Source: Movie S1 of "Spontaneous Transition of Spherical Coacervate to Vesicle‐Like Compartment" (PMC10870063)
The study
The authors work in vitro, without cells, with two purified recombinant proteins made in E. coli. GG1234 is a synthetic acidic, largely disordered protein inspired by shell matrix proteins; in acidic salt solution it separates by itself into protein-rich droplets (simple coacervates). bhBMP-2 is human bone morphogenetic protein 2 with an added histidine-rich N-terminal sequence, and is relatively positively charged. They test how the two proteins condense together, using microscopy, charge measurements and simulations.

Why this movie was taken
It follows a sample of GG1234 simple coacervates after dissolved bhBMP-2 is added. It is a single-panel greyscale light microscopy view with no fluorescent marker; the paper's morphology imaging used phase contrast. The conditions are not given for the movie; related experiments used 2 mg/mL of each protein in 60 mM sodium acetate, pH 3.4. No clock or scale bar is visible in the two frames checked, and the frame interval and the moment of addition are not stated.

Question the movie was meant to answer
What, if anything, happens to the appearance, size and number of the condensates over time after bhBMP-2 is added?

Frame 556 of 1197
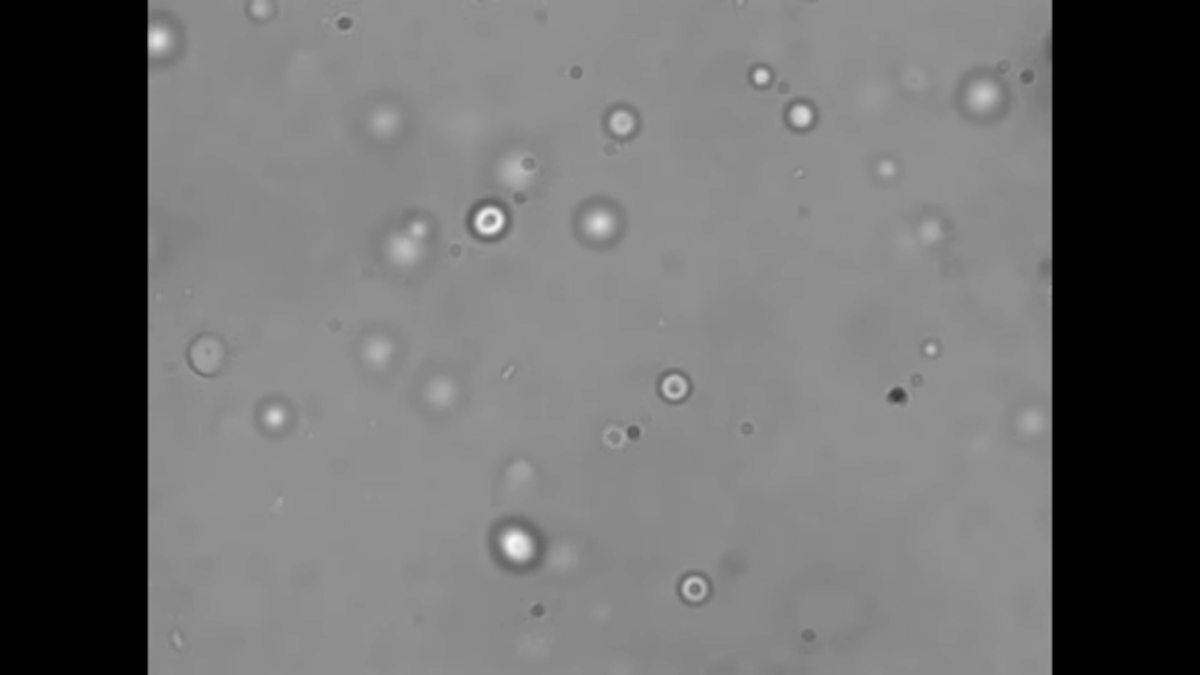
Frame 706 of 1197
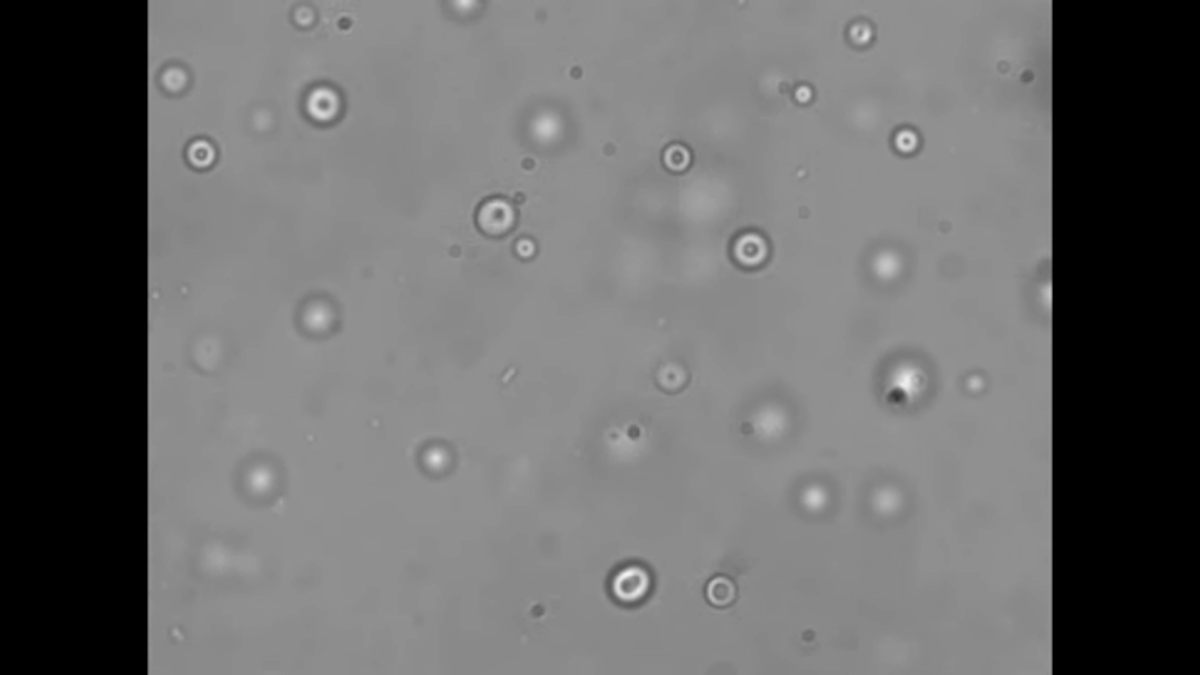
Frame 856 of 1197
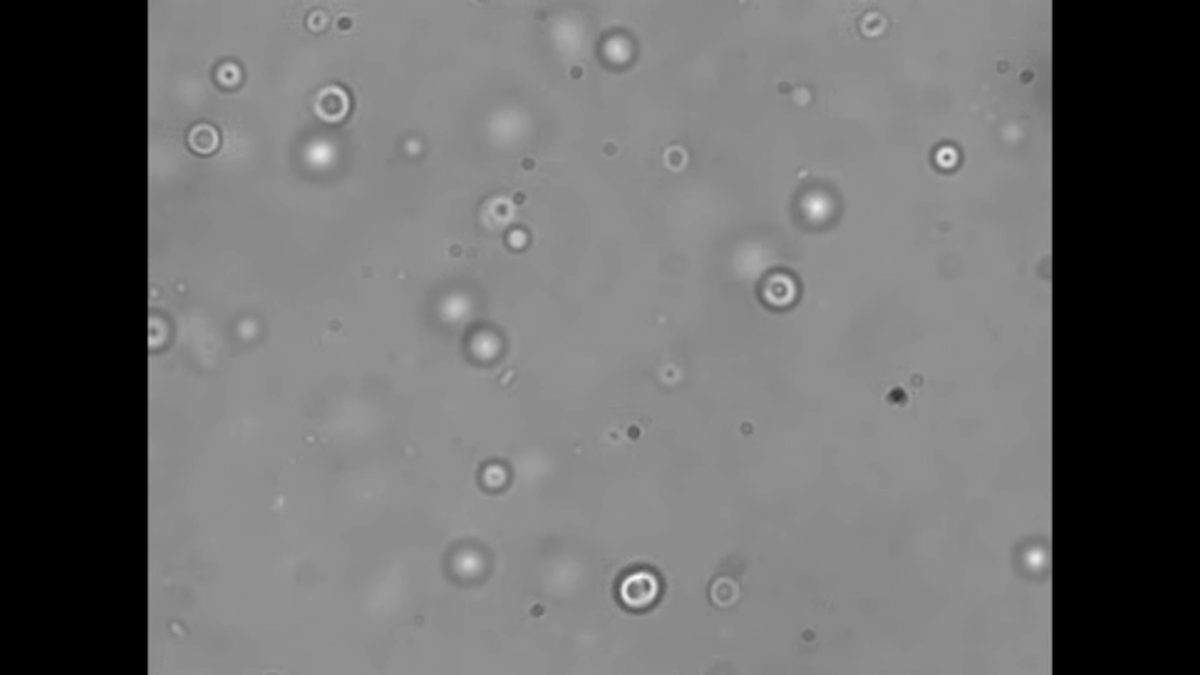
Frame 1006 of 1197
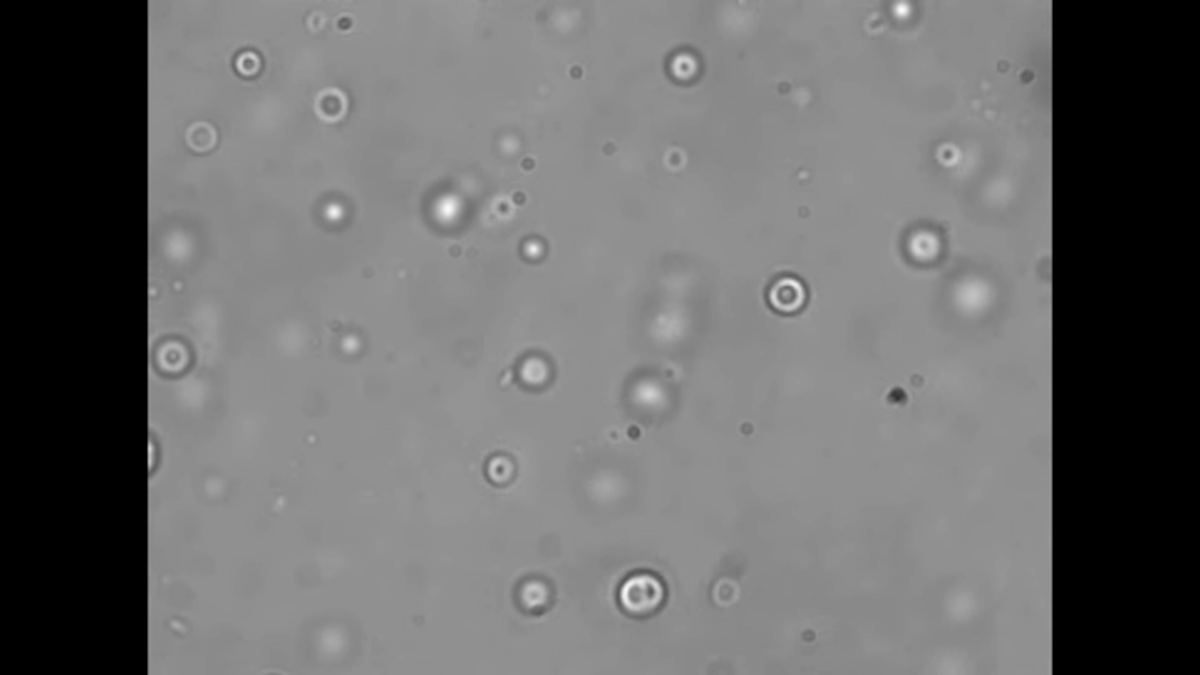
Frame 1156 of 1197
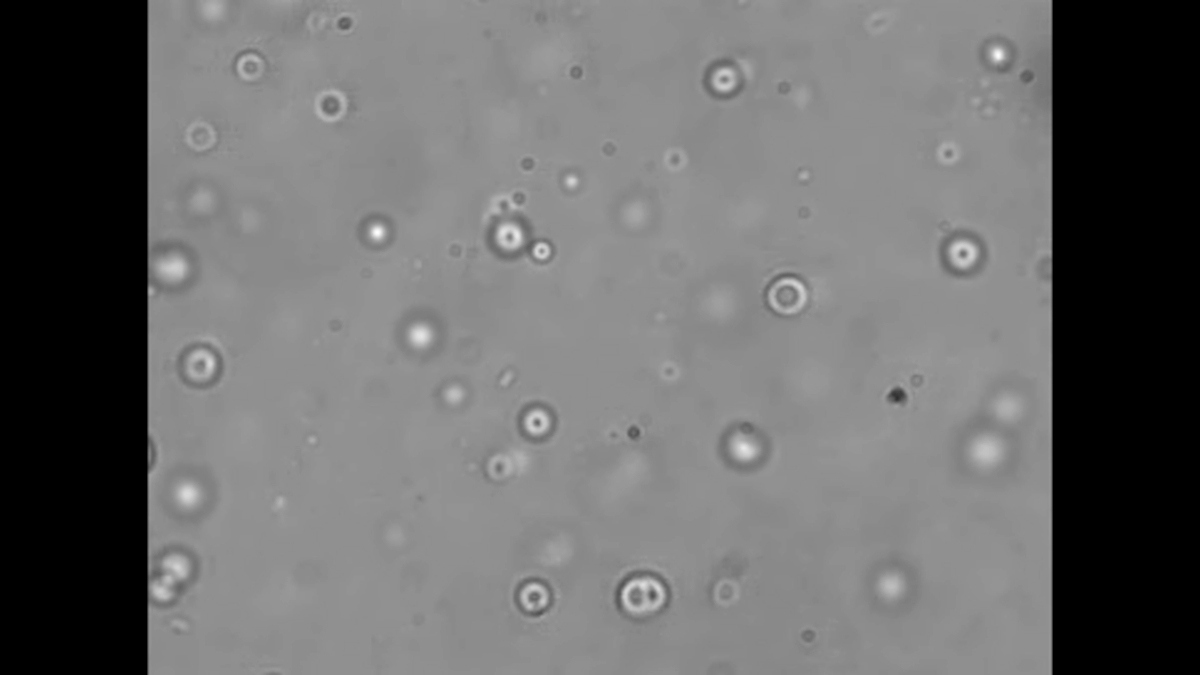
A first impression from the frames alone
Two-compartment droplet begins as an elongated body, and its long axis appears to turn through a large angle. Seen: the droplet looks round and blurred at frames 478-512 and clearly elongated at 546-556. It then shows an elongated ring with a slit-like core (615-717) and two pockets divided by a wall (from about 727). Its long axis seems to turn steadily one way: tilted at 546, upright near 580-615, tilted the other way at 649-751, and with the pockets nearly side by side by 956-1195. My notes missed this rotation. Inference: the wall may be the unmerged contact between two adhering or partly fused droplets, turning as one body in shear near the glass. The merger itself is not seen. A division of one lumen is the alternative.

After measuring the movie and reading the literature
One two-pocket droplet turns, then settles
One protein droplet with two hollow pockets turned through roughly 105 degrees as it drifted to rest, most simply as two stuck or partly merged droplets carried by the flow, though neither their joining nor the cause of the turn was seen.

What could not be tested comes first. The droplet enters already out of focus, so its origin is unseen; there is no z-stack, no label on the wall and no flow profile with height. Everything below rests on one body.

That body does turn. Its long axis swings clockwise from about 143° to 35° between frames 551 and 740, with agreement among thresholds and a second outline. None of 24 control tracks shows a turn that is both one-way and coherent. The controls are not silent: near-round droplets give large but incoherent angle changes, and one turns one way at an aspect ratio of only 1.038. The first reader's sequence is right, but "steadily" is not: more than half the turn takes about 40 frames. After frame 760 the pocket axis stays near 20° while two outlines drift in opposite directions, so late "rotation" is mostly outline or focus change.

The cause is inferred. Swirl in the image plane is over 20 times too slow, and the fast turning ends as the drift falls from 3.0 to 0.09 px per frame. Shear close to the glass is the simplest driver. The body looks roundest when upright (1.145, against 1.24 before and after), as a tilted rod would if it rolled along the flow. This test is only suggestive: the correlation fails a circular-shift null (p=0.10), the cross-flow component is not constant, and blur alone can lower the aspect ratio. In-plane spin therefore remains open.

The two pockets become separable as focus sharpens. Blurring later frames leaves one core, so an early single core is not evidence of division. Common travel over about 430 px argues against chance overlap. Whether the wall is an unmerged contact or a partition between two vacuoles is unsettled; the absence of a waist (solidity 0.97) counts against a simple touching pair. A second pair at the left edge changes angle by 24° at nearly constant spacing, but two droplets sliding past each other could do nearly the same.

The paper says these condensates collect without merging. It shows touching rings still separate at 5 min in Fig 3g and at 20-30 min in Fig S5, and a two-lumen figure-of-eight in Fig S4d. Arrested coalescence is known in FUS condensates. What remains new is small: one example of two pockets inside an apparently shared outline, and its turn. The one other movie opened is a simulation, so repetition is untested.

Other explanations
1. One condensate with two vacuoles, turning in the same way: about 0.3. For: continuous outline without a waist, unequal pockets. Against: figure-of-eight and touching pairs exist in the paper's images. Not excluded.
2. Division of one lumen by a growing wall in the movie: about 0.06. For: one core is resolved before two. Against: elongation precedes the cores; the split appears as focus sharpens; blur gives the single core, which shows defocus is sufficient, not that it is the cause.
3. Two unconnected droplets overlapping at different heights: under 0.03. Against: common motion over about 430 px.
4. In-plane swirl of the fluid as main cause: about 0.05. Against: over 20 times too slow, but that fit mixes droplets at different heights.
5. In-plane spin from another cause, such as transient sticking or Brownian turning: about 0.3. The roll test did not separate it (p=0.10).
6. Fit or focus artefact: under 0.05 for 541-740; likely a large part of the apparent turn after 760.

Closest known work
Nearest: PMC10870063 (source, opened): same system; touching pairs that stay separate (Figs 3g, S5) and a two-lumen figure-of-eight (Fig S4d). Left as new: one body whose two pockets share one apparently smooth outer outline, and its turn while drifting.
PMC8811844 (passages opened): arrested coalescence in FUS LC condensates. Same kind of incomplete merging; not hollow.
PMC8894376 (passages opened): hollow prion/α-synuclein/RNA condensates; no two-lumen body in the passages read.
PMC12594852 (opened, searched for fusion words): hollow FUS-ERG/DNA condensates; no relevant passage found.
PMC8924231 and PMC5869621: search openings only, not opened (maturation versus coalescence; rods in shear near a wall).

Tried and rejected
First tracker drifted onto the droplet's rim; replaced. In-plane swirl from neighbours: too small. Halo outline: unreliable after ~840. Aspect-ratio test for roll: suggestive but p=0.10 under circular shift. Two-minimum detector as a specific count of two-lumen bodies: rejected, fires in 4 of 24 controls. Second pair as a repeat: its separation of 29-32 px hardly distinguishes turning from sliding, and its early frames are cut by the edge. Outline growth not used as swelling, because focus changes too. Image-to-image polar correlation (-133° by 721) not relied on, since it accumulates through the blurred phase. Searches for two-lumen condensates and wall tumbling gave no direct match; they cover titles and abstracts only.

